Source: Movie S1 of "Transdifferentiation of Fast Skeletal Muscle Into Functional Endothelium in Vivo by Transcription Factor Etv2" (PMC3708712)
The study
The authors made zebrafish carrying a heat shock-inducible Etv2-mCherry fusion (hsp70l:etv2). Etv2 is a regulator of blood vessel development. They test what a pulse of Etv2 does to cells of the embryonic trunk, using live imaging of vessel and muscle reporters.

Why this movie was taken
It is the non-heat shocked control for time-lapse movies of heat-shocked embryos. It shows the trunk of a living triple transgenic embryo (kdrl:GFP, mylpfa:mRFP, hsp70l:etv2) in one two-colour confocal view. Green is kdrl:GFP, a vascular endothelial reporter that normally marks intersomitic and axial vessels; red is mylpfa:mRFP, a fast skeletal muscle fibre reporter. Induced Etv2-mCherry would also be red, in nuclei, but the inducing heat shock was not given. There are 47 frames, with no printed clock or scale bar. The matching heat-shocked movie runs from 8 to 22 h after heat shock at 24 h postfertilization; the control probably covers a similar period, but this is not stated.

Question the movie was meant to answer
Without heat shock, where are the green and red signals in the trunk, and how do their position, shape and brightness change over time?

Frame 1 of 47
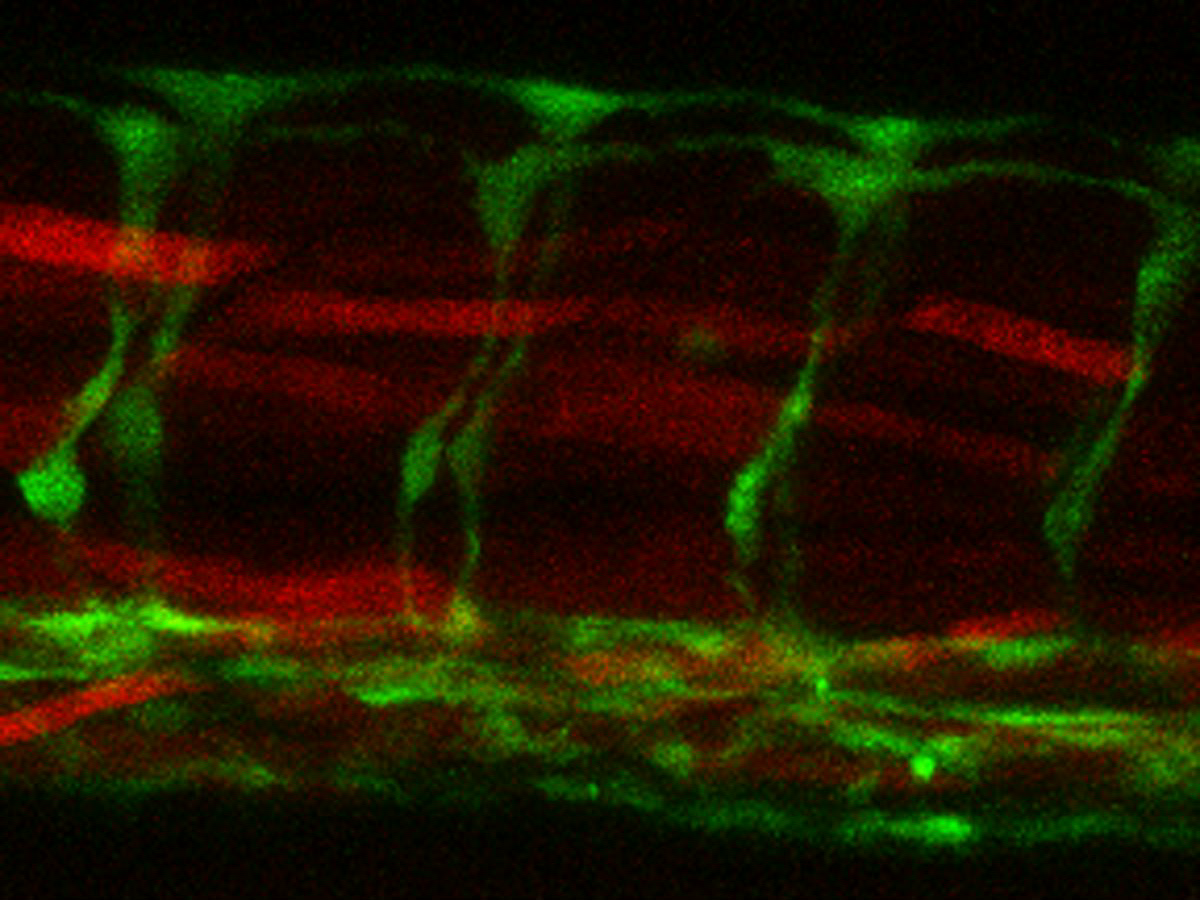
The trunk is completing its first segmental vessel network beside muscle that is already differentiating, and no heat shock has been given to induce Etv2. In zebrafish, endothelial cells sprout from the dorsal aorta, guided largely by VEGF, climb along the somite boundaries as intersomitic vessels, then join neighbours to form the paired dorsal longitudinal anastomotic vessels. Etv2 normally drives endothelial specification in early mesoderm. The experiment asks whether a pulse of it can push committed fast muscle toward an endothelial fate, so this control shows what both lineages do without it.

The kdrl:GFP endothelium is restricted to vessels. Left and right intersomitic sprouts appear as offset pairs, and their dorsal cells spread into T-shaped junctions with thin arms bridging most segments. Bulges along the stalks are probably endothelial cell bodies around their nuclei; the very thin stretches near the aorta suggest that many sprouts are not yet fully lumenised. Ventrally, the axial vessels form a dense plexus, probably aorta and cardinal vein.

The mylpfa:mRFP fibres are elongated and span the segments between vessels, with uneven reporter levels from fibre to fibre. Where both reporters coincide, muscle and vessel probably overlap in depth. No nuclear mCherry pattern is evident, as expected without induction.

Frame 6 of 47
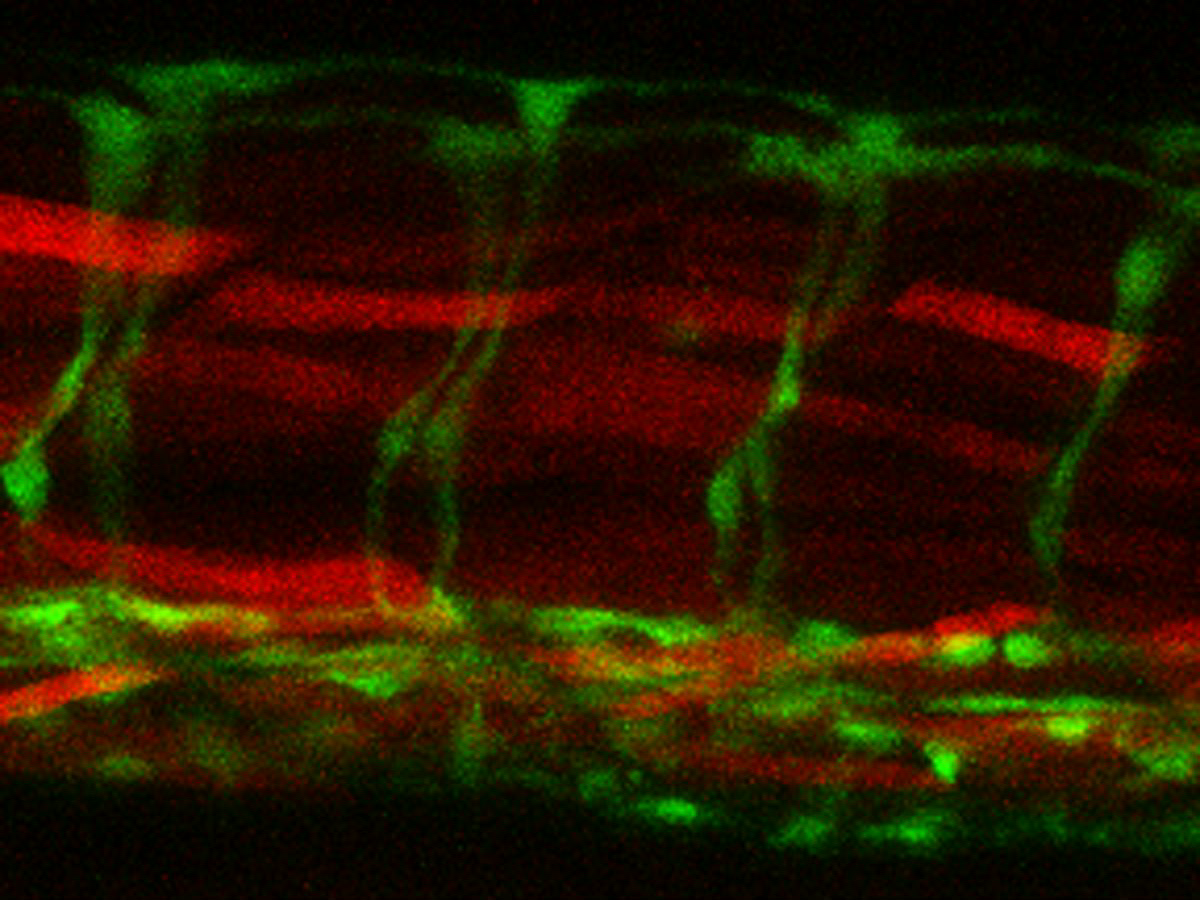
The endothelium is still adding cells as the network joins up. In the third intersomitic pair, the dorsal cell of the nearer sprout pulls into a compact, bright body by frame 2. By frame 3 its signal has spread into two parts along the dorsal longitudinal vessel, and it now has a separate swelling on one side and a thicker arm on the other. This is probably mitosis: rounding concentrates the GFP, then the daughters flatten along the vessel axis, supplying cells for the anastomosis without breaking it. In the axial plexus, one elongated cell gives way to two rounded neighbours by frame 6, possibly another division, though cells moving in depth could look the same.

The mylpfa:mRFP fibres stay elongated and in register while their reporter climbs: the same fibres, dorsal and ventral, are already about 20 to 75% brighter than in frame 1. The overall kdrl:GFP level barely changes, so fast muscle is probably still accumulating the reporter as it differentiates, although a change in depth or detection cannot be excluded. None gains kdrl:GFP, so fast muscle keeps its identity without induction.

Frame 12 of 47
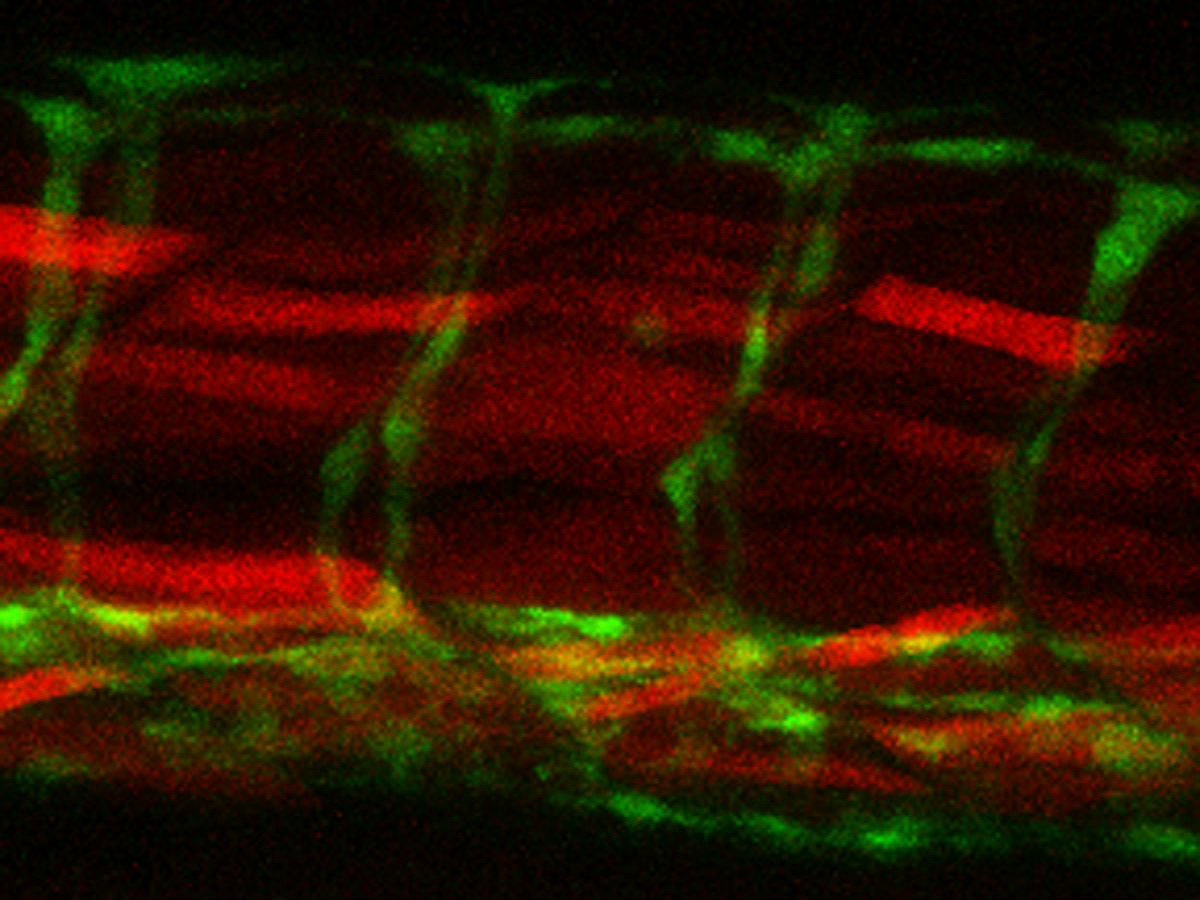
The endothelium adds cells and also moves them down its stalks. In the first pair, the dorsal cell of the nearer sprout narrows and brightens in frame 9, becomes two compact bodies stacked along the vessel in frame 10, and has flattened again by frame 11. This is the clearest division so far, probably with cytokinesis near completion when the bodies separate. The sprout keeps its connections, so the vessel gains a cell without retracting.

In the far sprouts of the second and third pairs, the bright body at the dorsal junction leaves it from frames 7 to 8 and moves toward the aorta, reaching nearly halfway down the stalk in the second pair and about a quarter in the third. The junctions stay joined by thin endothelium, so cells probably redistribute from the anastomosis into stalks that were thinly populated; a daughter of an unseen division is also possible. In the fourth segment the dorsal cell body instead shifts up and widens at the anastomosis.

In the third pair, the two parts of the earlier dividing cell are now elongated bodies on either side of the junction. The axial pair flattens by frame 7, also consistent with division.

The mylpfa:mRFP fibres keep their shape, brighten further and gain no kdrl:GFP.

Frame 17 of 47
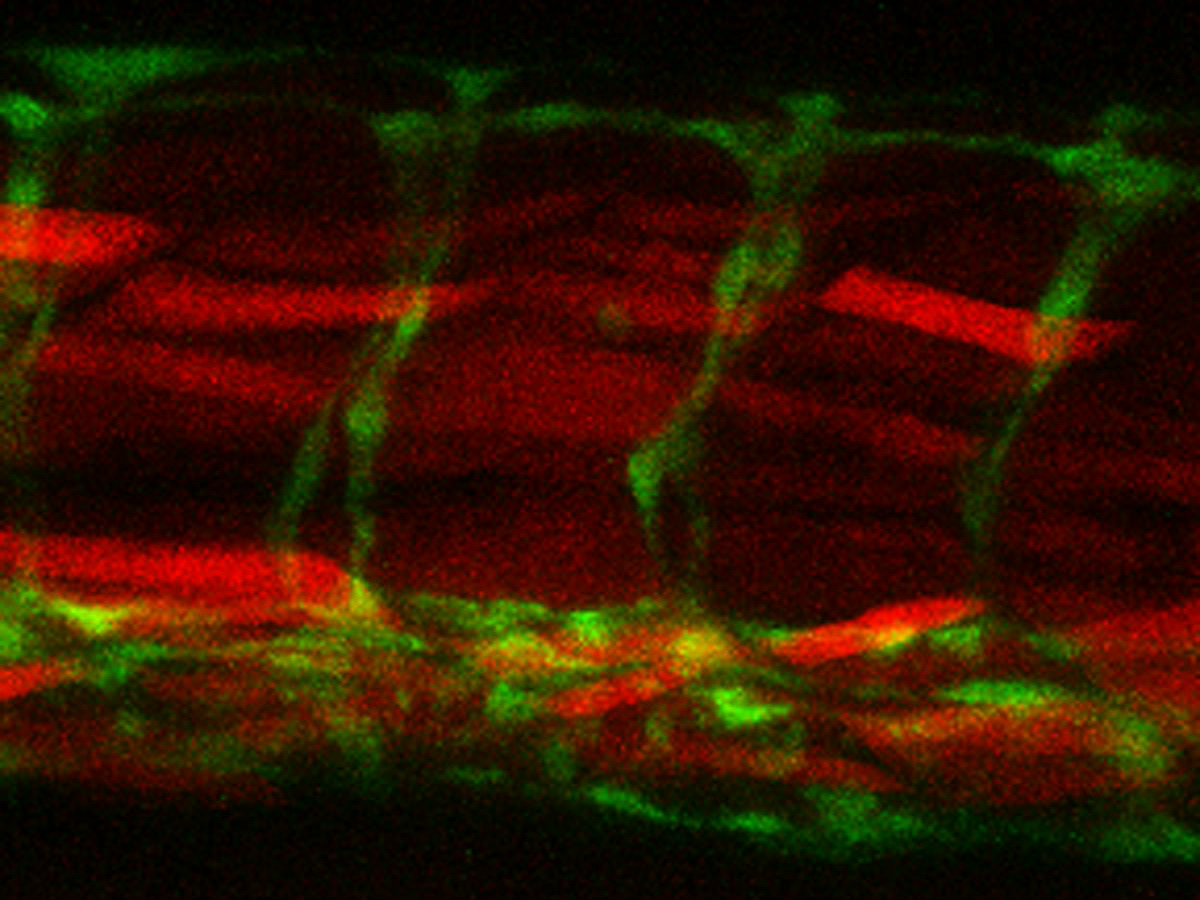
The near-side dorsal vessel becomes more continuous while cells shuffle along the stalks. Between the second and third pairs, the weakest stretch of the anastomosis roughly doubles in kdrl:GFP by frame 14, so a thin bridge becomes an unbroken cord, and then begins to thin as its cells elongate. Neighbouring cells are probably extending their overlap, which a continuous tube would need.

The fourth segment's vessel now seems to place cells at both its dorsal end and along its stalk. Its large dorsal cell body becomes compact and brightest in frame 13, then its signal spreads in frame 14. By frames 15 to 17, one body lies across the anastomosis with side arms and another occupies the upper stalk. This probably was a division, so the upward shift I called migration may partly have been shape change before mitosis, although redistribution of an existing neighbour remains possible.

In the third pair, the nearer sprout's cell body climbs until it sits beside the body that came down its partner. Movement in opposite directions along intact stalks suggests endothelial cells rearranging within the vessels. Neither body shows a clear hollow, so there is no sign of a lumen here yet.

The mylpfa:mRFP fibres keep their shape, brighten more slowly and gain no kdrl:GFP.

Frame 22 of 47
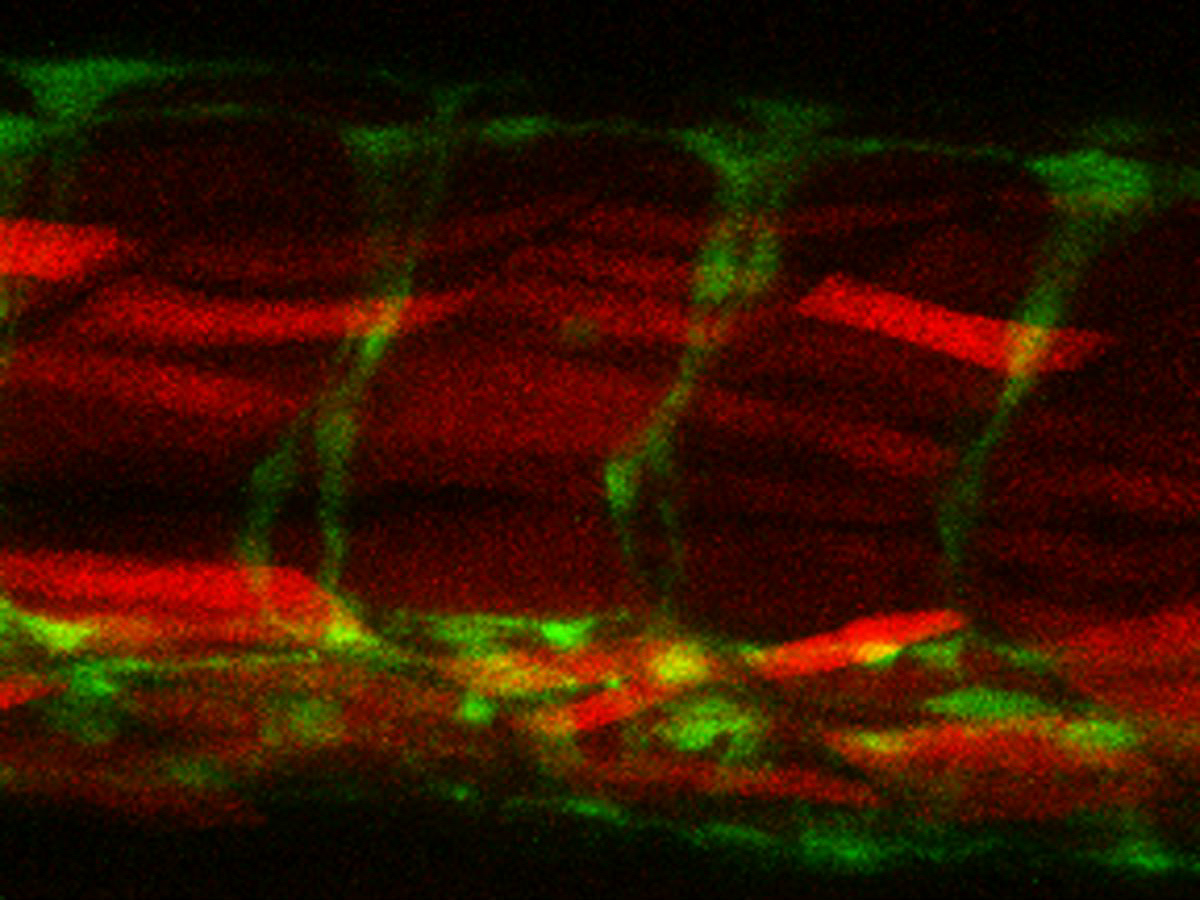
The intersomitic vessels are now mostly reshaping the cells they have, with no new division clear enough to call. In the second pair, a rounded mid-stalk cell body stays prominent through frames 18 and 19, then flattens along the vessel by frame 22, leaving a smoother stalk of more even width. The endothelial cell is probably spreading along its neighbours, which could prepare the vessel for a continuous lumen, but no open channel is resolved.

In the fourth segment, the cell at the anastomosis gathers into a broader, more compact body while its connections persist. The paired cells in the third segment stay side by side, so their climb has paused. Below them, an axial endothelial cell spreads from a compact patch into a broken ring around a dark space, probably venous plexus remodelling.

The dorsal bridges look fainter but unbroken, part of a slow dimming of GFP in all vessels that depth or bleaching could cause. The mylpfa:mRFP of followed fibres, by contrast, now stands about 1.5 to 2.5 times above frame 1, dorsally as well as ventrally, and its rise is slowing. This fits fast muscle approaching a mature reporter level. No fibre gains kdrl:GFP.

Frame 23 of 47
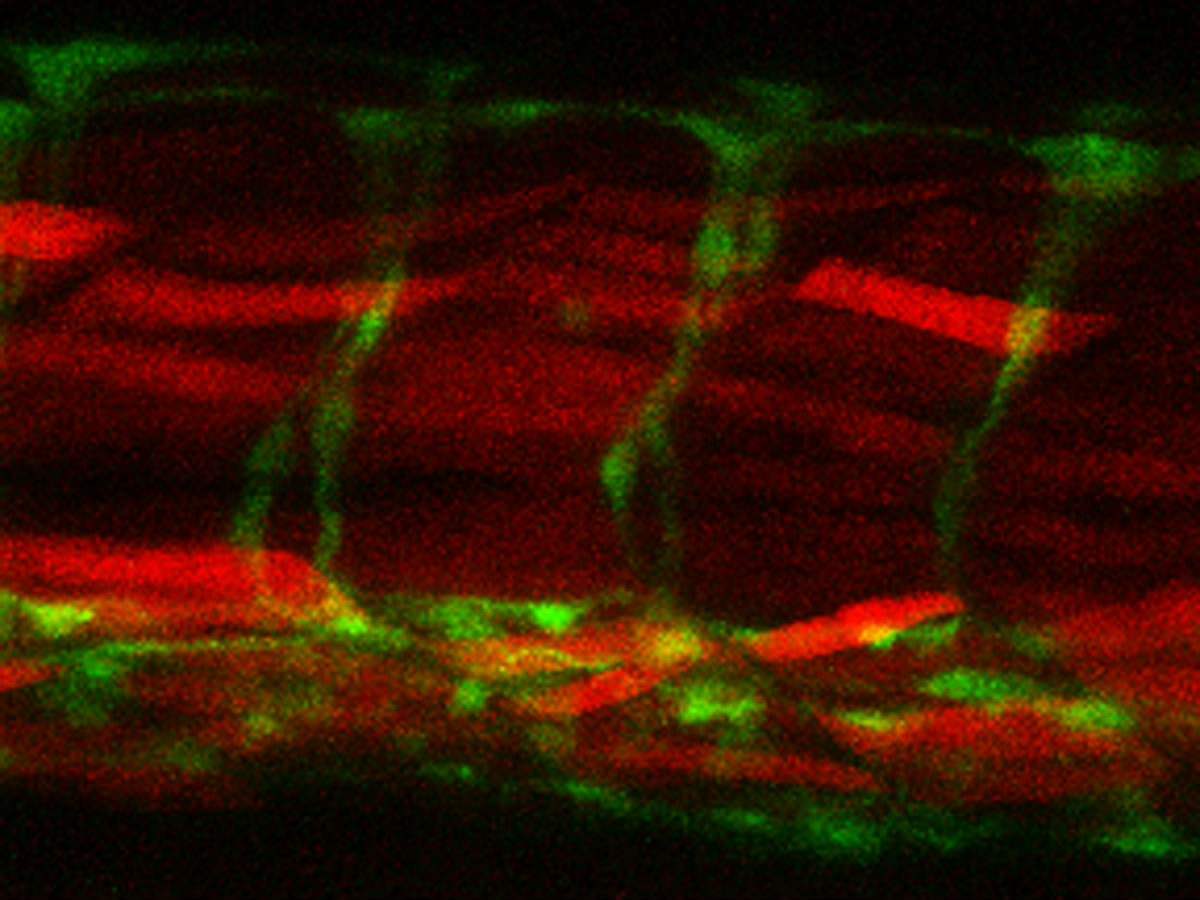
The vascular network holds its arrangement over this single interval. The intersomitic stalks, their dorsal junctions and the paired cells in the third segment all persist, with no new sprout or clear division. Vessels and muscle fibres shift dorsally together and by the same amount in the dorsal and ventral trunk, undoing a ventral shift one frame earlier. Such a rigid displacement of everything comes from the specimen or the stage, not from endothelial migration or bending of the trunk.

The axial cell below the third pair no longer outlines a clear dark space and again forms a compact, uneven patch. The ring I linked to venous plexus remodelling was therefore short-lived, and a change in cell shape or depth explains it as well as a forming lumen would. The dorsal bridge between the second and third segments stays traceable at much the same strength, so its earlier fading has not become a break.

The mylpfa:mRFP fibres keep their shape and gain no kdrl:GFP.

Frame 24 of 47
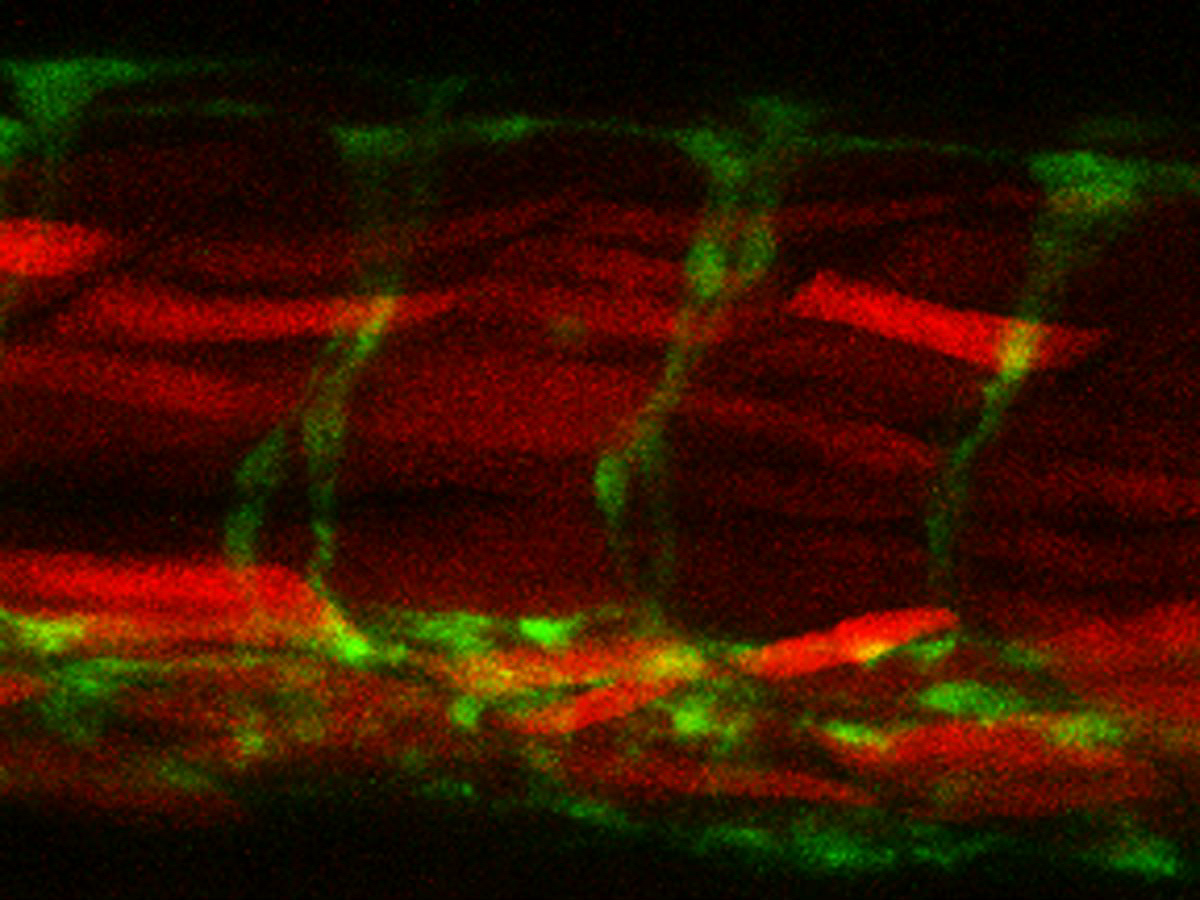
The vascular network again keeps its arrangement, and the whole field shifts back ventrally, vessels and fibres together and by nearly the same amount as before. This reversal supports a rigid displacement of the specimen or stage rather than endothelial migration. Because neighbouring cells keep their relative positions, nothing here suggests that the vessels are sliding past the muscle.

The endothelial cells change only subtly. In the third pair, the body low on one stalk looks smoother and more oval, still tethered by a faint stalk to the axial vessels, and the two upper cells remain side by side. Rounding can precede division, but this change is too small to call. The axial cell below them contracts to a smaller patch with no ring, so a lasting lumen there still lacks support, and a change in depth could explain it.

The mylpfa:mRFP fibres keep their shape, and none gains convincing kdrl:GFP; the overlaps stay where vessels cross fibres.

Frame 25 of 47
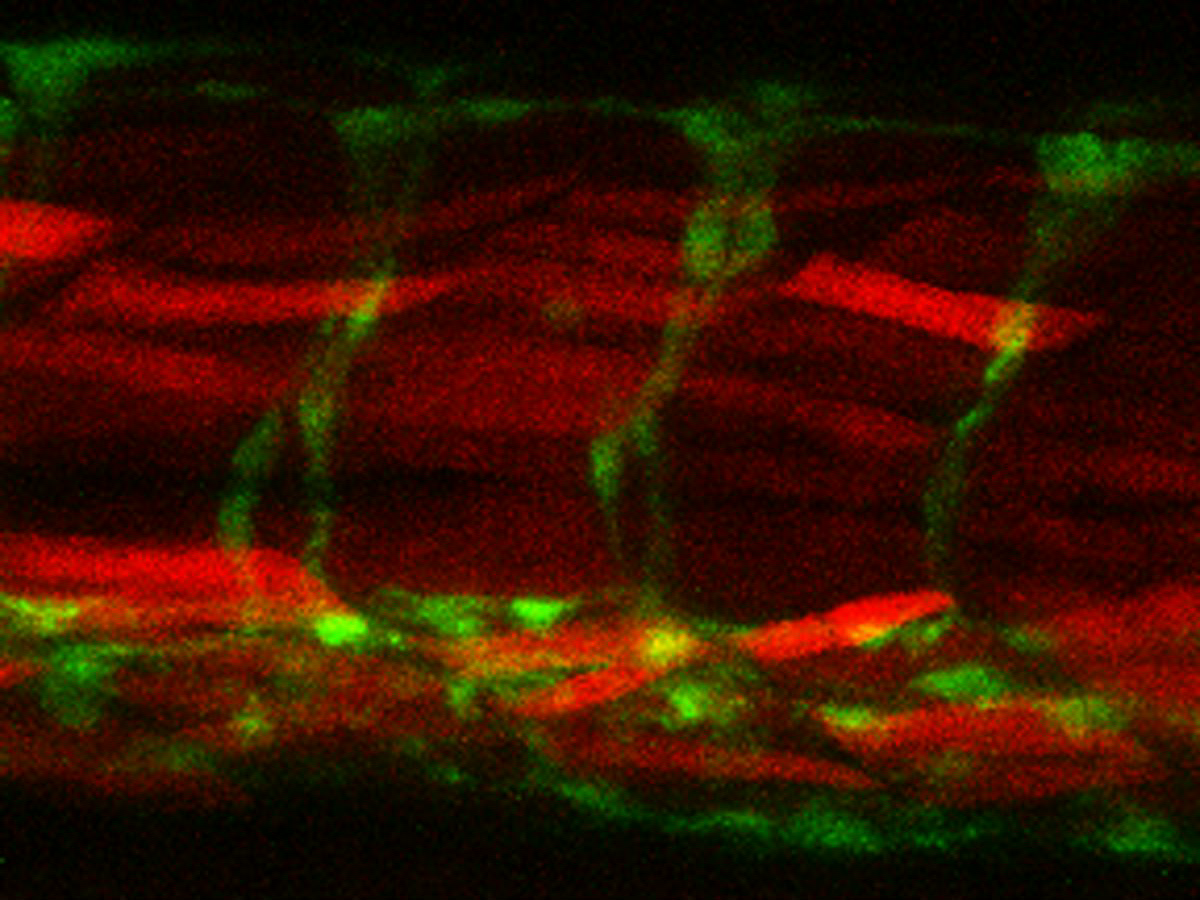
The vessels keep their connections while a few endothelial cells change shape within them; the whole field shifts dorsally again, carrying vessels and fibres together. At the aortic base of the second pair, an endothelial cell draws in from a slanted, elongated form to a compact body, now one of the brightest in the axial vessels. This could be rounding before mitosis, but no daughters are visible.

In the third pair, the two upper cells stay side by side. The nearer one is filled and brightest at its centre, so it gives no sign of a hollow, and the stalk below cannot be called open. Lower on that stalk, the cell that looked smooth and oval now tapers along the vessel. It did not divide, so its brief rounding was probably ordinary shape change or a shift in depth.

The mylpfa:mRFP fibres remain elongated, with kdrl:GFP overlap still confined to where vessels lie across them, so there is no sign of muscle changing fate.

